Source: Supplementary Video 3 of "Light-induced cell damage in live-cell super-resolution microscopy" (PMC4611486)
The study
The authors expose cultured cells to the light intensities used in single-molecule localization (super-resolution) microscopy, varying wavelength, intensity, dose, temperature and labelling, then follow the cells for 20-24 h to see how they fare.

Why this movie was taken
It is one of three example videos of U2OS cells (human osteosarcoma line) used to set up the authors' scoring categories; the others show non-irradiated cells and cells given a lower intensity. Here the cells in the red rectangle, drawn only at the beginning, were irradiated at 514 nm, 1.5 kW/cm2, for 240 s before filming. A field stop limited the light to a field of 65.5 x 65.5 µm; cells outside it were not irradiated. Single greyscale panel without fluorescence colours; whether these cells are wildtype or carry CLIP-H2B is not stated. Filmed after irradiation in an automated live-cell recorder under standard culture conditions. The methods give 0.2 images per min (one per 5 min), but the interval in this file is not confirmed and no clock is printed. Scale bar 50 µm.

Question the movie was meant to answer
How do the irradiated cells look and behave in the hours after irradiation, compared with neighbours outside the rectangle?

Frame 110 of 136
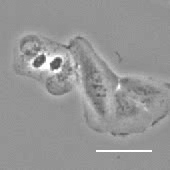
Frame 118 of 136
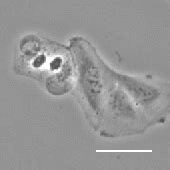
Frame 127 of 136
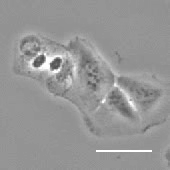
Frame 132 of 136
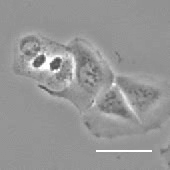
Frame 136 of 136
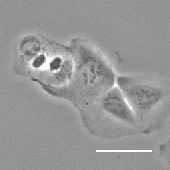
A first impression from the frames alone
Living cell embraces the dead cell from two sides, and the bleb loses its outline as the arm passes. Seen: the living cell holds a lobe at the remnant's upper corner and extends a second, dark ruffled arm along its lower side, ending against the lower margin at frame 136. The right bleb, still a round body near frame 120, loses its dark, round appearance between about frames 124 and 132, while the untouched left bleb keeps its round outline. Established: non-professional phagocytes can surround dead cells. Inference: the two-sided geometry could be an early attempt to engulf a corpse about as large as the engulfing cell, or simply spreading guided by an obstacle. The movie ends before the outcome.

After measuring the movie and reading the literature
Living cell spreads around a light-killed neighbour
In one movie, a living cancer cell spreads along two sides of a neighbouring pair killed by laser light, and one bulge of the dead pair loses its outline as the arm passes, but the movie ends before showing whether this is eating or simply crawling past.

What cannot be tested comes first: one phase-contrast plane without labels cannot show over from under, or uptake from adhesion, and the movie ends soon after the decisive change. Everything below concerns one living cell, one dead pair and one bleb.

At high dose the two irradiated cells die in place, swell two blebs and remain stuck to the dish. An unirradiated neighbour touches them at about frame 57. Matching to Fig 1c gives about 10 minutes per frame, so frames 120-136 last about 2.7 hours.

The observation holds. The upper lobe has been at the remnant's corner since about frame 74. From about frame 122 a second arm follows the lower margin, moving about 21 um between frames 128 and 136, a speed of the same order as the cell's earlier approach. The touched bleb's rim fades from -27 to -12 grey levels within five frames; the untouched bleb stays near -28. Drift and focus cannot explain this, since the left side is still to 0.1 pixel.

The change has two stages. Through frame 131 a granule inside the bleb does not move, so the bleb is still there and only edge contrast is lost. An optical effect of another cell abutting or overlapping it would do this, but that is inference. From 132 the granule is not found and about 7 um of the bleb's lower footprint is covered or vacated.

Some measurements go against my first account. By sector, the bleb's far, left side fades first and the arm side later, although the dark ruffle contaminates the arm-side sectors. I also claimed the upper corner had been replaced earlier; a dark spot there stays put through frame 100, so I withdraw that. The arm's ruffle is somewhat darker than the free edges sampled. These keep engulfment (about 25%) and coincident bleb collapse (about 10%) open beside ordinary spreading (about 62%).

In Video 2, 2 of 2 apoptotic corpses move after living cells touch them, one about 10 frames later and one about 40. In Video 3 the remnant does not move. Riding on the cell and uptake look alike. Video 1 has no corpse.

Fig 1c shows the upper lobe without comment; the arm and bleb change appear only in the video, and the text read does not discuss them. Ordinary cells engulfing dead neighbours is well documented, nearest PMC6695441. What remains new is only the setting, an adherent light-fixed corpse, without proof of uptake. Longer filming with a membrane or pH-sensitive label, and an inert obstacle as control, would decide it.

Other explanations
1. Early or attempted engulfment (about 25%). For: two-sided geometry, dense ruffle, bleb covered; in Video 2, 2 of 2 corpses move only after contact: corpse 1, touched at about 68-70, from x17,y53 at frame 76 to x41,y53 at 91, with the cell's nucleus beside or beneath it; corpse 2, touched by about 68, stays near x62,y82 until 106 and then reaches x57,y70 by 112. Against: 0 closures and 0 internalised pieces seen in Video 3, where the remnant stays anchored; riding on the cell explains Video 2 equally well.
2. Spontaneous bleb collapse coinciding with the arm (about 10%, raised after). For: slow shrinkage before contact (kymograph); first fading on the side away from the arm. Against: sudden onset within 1-2 frames of the arm's arrival; the left bleb is unchanged; the internal granule does not move while the rim fades.
3. Focus, drift or display artefact (under 3%). Against: left bleb, left nucleus and background stable.

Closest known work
Nearest opened: PMC6695441 (passages): 21 of 21 normal cell lines engulf heat-killed necrotic cells of their own line; same kind of behaviour, but added corpses and complete internalisation by fluorescence. PMC7864402 (abstract, methods and start of results): five human lines internalise added heat-killed cells, with stages of uptake in fixed samples. PMC3312890 (passages): time-lapse of astrocyte processes adhering to, gathering and engulfing whole corpses; free-floating corpses. PMC6796833 (passages): live L929 and NIH3T3 cells engulf necroptotic cells, with a movie and an actin label. PMC3292564 (abstract only): stem cells grown on chemically fixed feeders. Left as new: only the setting, a corpse still adherent and light-'fixed', in U2OS, without proof of uptake.

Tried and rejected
Withdrawn after a check: that fading starts on the arm's side (left sectors depart first), and that the upper corner was already replaced by frames 91-109 (its dark spot persists at x71-75,y51-53 through 100, so overlap or abutment fits better than removal; row profiles ambiguous). Rejected: drift or focus (left side fixed); the whole bleb being pushed from first contact (granule stationary through 131); whole-remnant displacement (under 0.5 px). Not used: template matching of the bleb after 127 (correlations about 0.4-0.6), fitted rim radius (confounded by the arm), Video 2 centroids at frames 94-100 (merged objects).

